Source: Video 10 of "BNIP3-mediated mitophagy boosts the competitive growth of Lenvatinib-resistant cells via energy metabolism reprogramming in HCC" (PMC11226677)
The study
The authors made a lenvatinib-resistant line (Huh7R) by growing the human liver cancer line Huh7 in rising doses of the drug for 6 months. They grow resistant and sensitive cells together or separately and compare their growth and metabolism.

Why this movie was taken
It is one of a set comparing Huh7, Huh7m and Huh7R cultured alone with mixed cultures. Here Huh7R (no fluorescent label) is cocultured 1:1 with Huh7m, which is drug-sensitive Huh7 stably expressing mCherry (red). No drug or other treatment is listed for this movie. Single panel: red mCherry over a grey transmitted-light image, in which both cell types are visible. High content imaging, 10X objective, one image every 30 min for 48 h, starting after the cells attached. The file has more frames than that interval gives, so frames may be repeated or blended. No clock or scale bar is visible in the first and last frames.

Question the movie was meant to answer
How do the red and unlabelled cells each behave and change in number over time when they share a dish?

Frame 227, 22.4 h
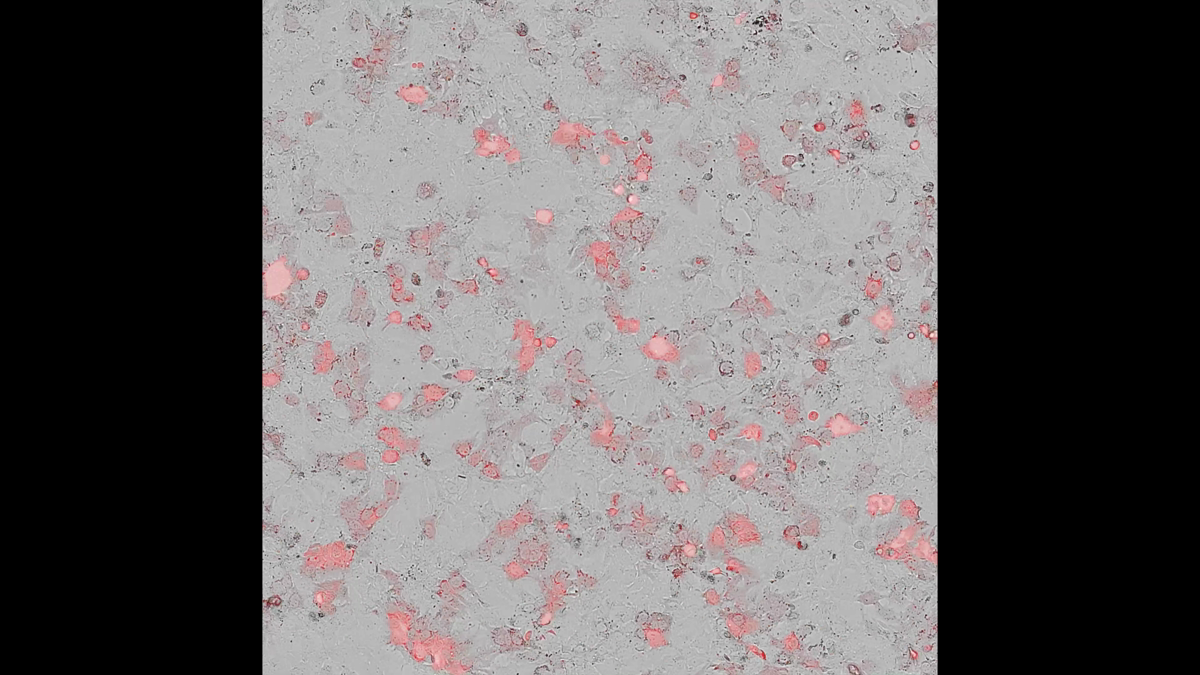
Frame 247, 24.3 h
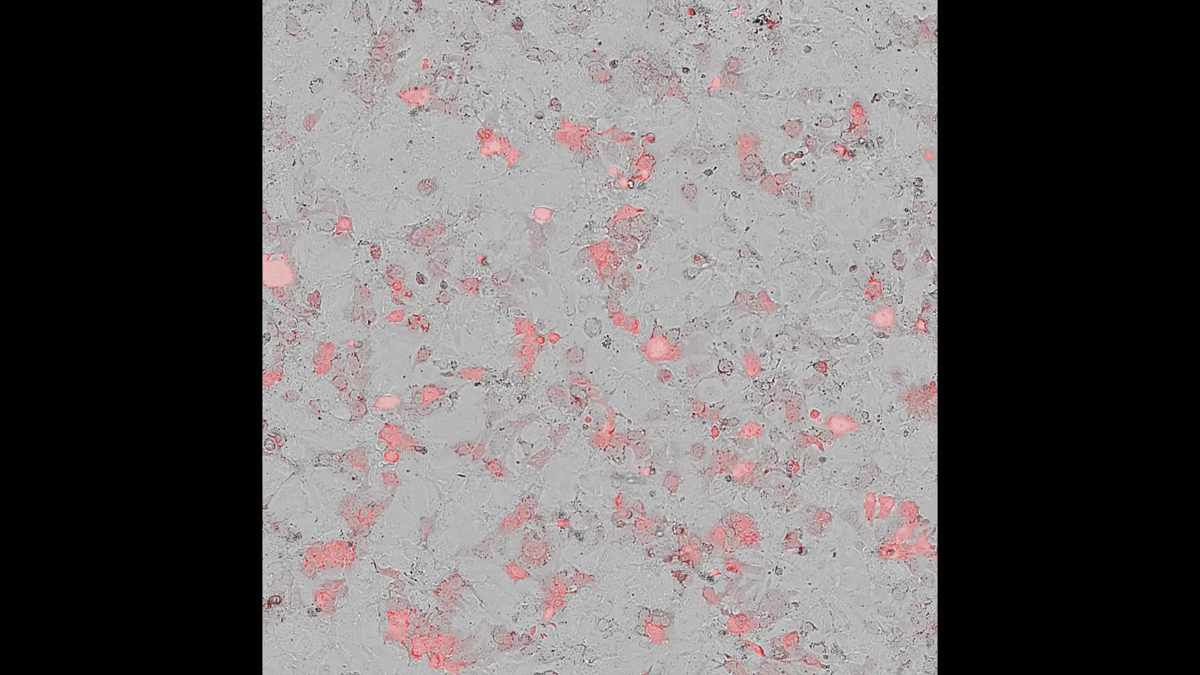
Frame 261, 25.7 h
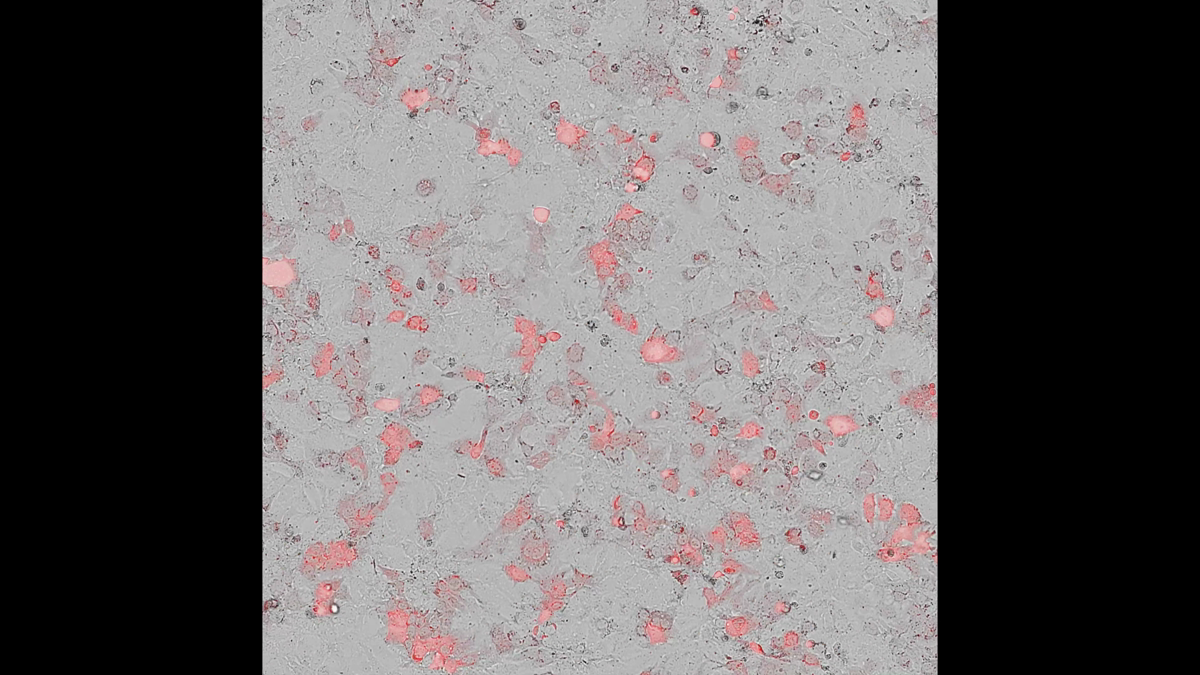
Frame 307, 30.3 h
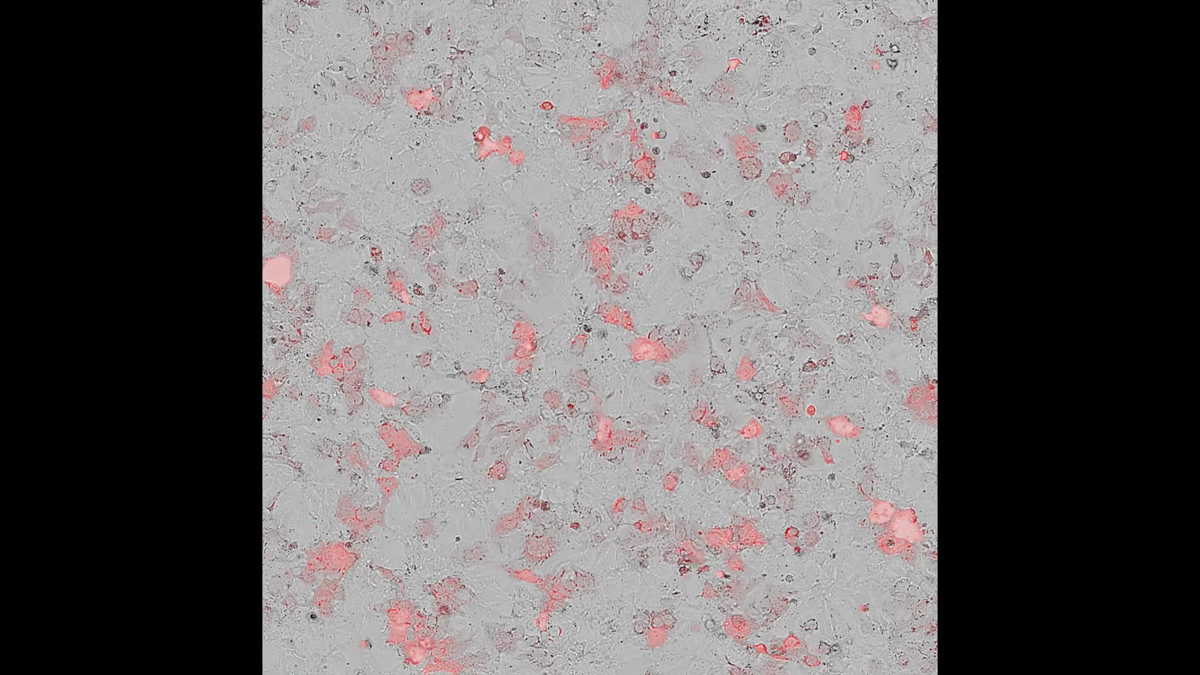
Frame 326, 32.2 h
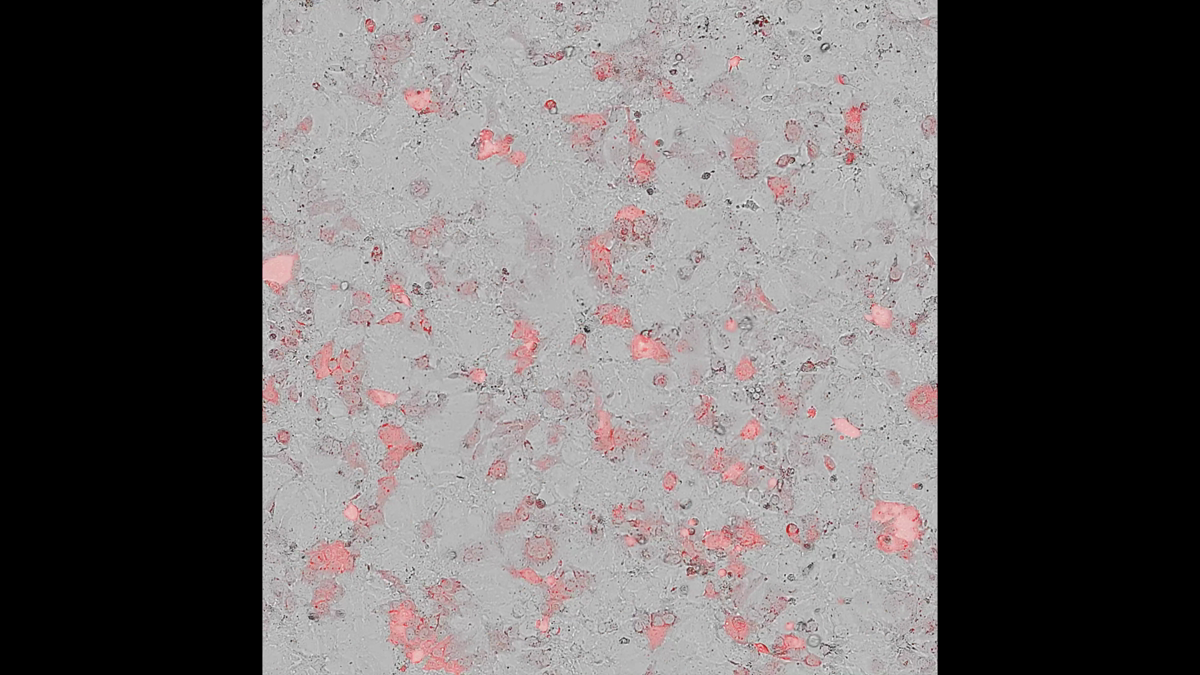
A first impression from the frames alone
Huh7m expansion stalls beside Huh7R although the cells still divide. Seen: Huh7m still round, cleave and re-spread after 22 h, yet mCherry-covered area changes only about 3% from 23 to 48 h. Rounded cells are shed or fragment meanwhile. My notes record about +50% in Huh7m alone and +40% beside ordinary Huh7 over the same period, and no growth (about -7%) in a second Huh7R mixture. Inference: Huh7R neighbours, or medium they have changed, raise loss or lower mitotic entry in Huh7m. Crowding alone explains this poorly because the ordinary Huh7 mixture is fuller. Area is not cell number, and each condition is one field.

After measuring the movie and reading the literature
Late stall: red cells rarely divide
In three filmed dishes shared with drug-resistant liver cancer cells, red drug-sensitive cells stop expanding late on, mainly because clear divisions become rare (3 of 105 scored events in this film against 52 of 105 beside ordinary cells) while many detached red cells drift past; the resistant cells also divide less by then, and the cause is untested.

Sensitive Huh7m cells sharing a dish with Huh7R stop expanding in the second half of the movie. Post-break red area changes by -5 to +8% across five thresholds in 25.5 h, while Huh7m alone gains about 46% and Huh7m beside ordinary Huh7 about 39%. The stall appears in 3 of 3 Huh7R mixtures measured and in neither movie without Huh7R. The tests that would settle the cause (nuclear counts, replicate wells, conditioned medium) cannot be run on these files.

The picture of cells that still divide but are lost as fast is mostly wrong. I collected newly appearing round red objects, hid the movie names and scored what followed. Beside Huh7, 52 of 105 were clear divisions; beside Huh7R, 3 of 105, with 6 uncertain; in the second mixture, 0 of 105. Most bright round objects in the main movie were detached cells (31 of 45, against 4 of 45). Division was already low before the break (8 of 60 against 34 of 60) although area grew nearly as fast, so area is a poor stand-in for number; spreading may explain this.

Whether Huh7R singles out Huh7m is unclear. Clear divisions of unlabelled Huh7R in the same dish fell from 12 of 36 to 0 of 36, and in an enlarged repeat from 5 of 20 to 0 of 20. Huh7R alone, with no Huh7m to compete against, fell from 12 of 40 to 2 of 40. That last count goes against my earlier reading of a full stop: 9 more of the 40, and 12 of 60 in another set, were uncertain, because these cells are thin. So late Huh7R slows but does not stop, and the paper's counts show it still rising. Confluence or spent medium slowing both lines, and true competition, both remain open. Crowding cannot be dismissed merely because the Huh7 mixture looks fuller.

The file also hides a recording gap near frames 219-224, roughly 10-15 h judged from image similarity, at about the same point in all four red movies checked. Only slopes within each half are used.

The paper already reports and plots the stall and death of Huh7m (Fig. 3K) and shows the label itself is harmless (Fig. S1). What is left as new is small: the stall reflects few divisions as well as shedding, and resistant cells also divide less late on. Each condition is one field scored by one observer.

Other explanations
(1) Loser-specific competition (the authors): Huh7m is suppressed and dies while Huh7R expands. For: their counts, flow ratios (Fig. 1I,J), a second cell-line pair (Fig. S1P,Q), SYTOX (Fig. 3G,H); many detached red cells here; residual Huh7R division alone. Against: no clear Huh7R mitosis in the mix post-break (0/36, 0/60, 0/20). About 0.4; can co-exist with shared slowing.
(2) Crowding. The first reader set it aside because the Huh7 mixture is fuller. Not excluded: Huh7R looks confluent by frame 225 and lines differ in stopping density. Density was not measured. Part of the best explanation.
(3) Normal division balanced by loss. Rejected: 3/105 vs 52/105. About 0.05.
(4) Imaging artefact. Display is rescaled at the break and red is dimmer in main, but slopes are flat at five thresholds and the dim-cell test gave 2/60 vs 26/60. About 0.05.
(5) Differences between wells or plates rather than line. Not excluded with one field each, though 3 of 3 Huh7R mixes agree. About 0.1-0.15.

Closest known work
Nearest: PMC11226677 (opened, source): same stall and death of Huh7m beside Huh7R. Left as new: only the split of the stall into few divisions plus shedding, and fewer Huh7R divisions late.
PMC5626713 (opened, passages): pairs of human cancer lines, mitotic and apoptotic indices over 5 h; losers die more, but the H1975 loser's mitotic index ROSE in coculture, opposite to here.
PMC8137148 (opened, passages): model of epithelial competition; proliferation ceases above a density and homeostatic density decides the mechanical outcome; MDCK scribble cells, no drug resistance.
PMC10310817, PMC7301982 (not opened; abstracts): sensitive/resistant breast cancer cocultures; in the first, sensitive cells compete better without drug.

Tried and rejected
My own first claim that Huh7R stops dividing: withdrawn after an enlarged, contrast-raised repeat found 2/40 clear and 9/40 uncertain divisions in Huh7R alone. Levels across the break (rescaled, gap). Grey-texture coverage as a crowding measure (contrast-dependent). Automatic round-blob counts as mitosis rate: main had more raw events (167 vs 97) because floating cells dominate. First unlabelled-cell detector: only 8 events in the Huh7m+Huh7 control. Limits: one scorer, background shade partly reveals the movie, one field per condition.

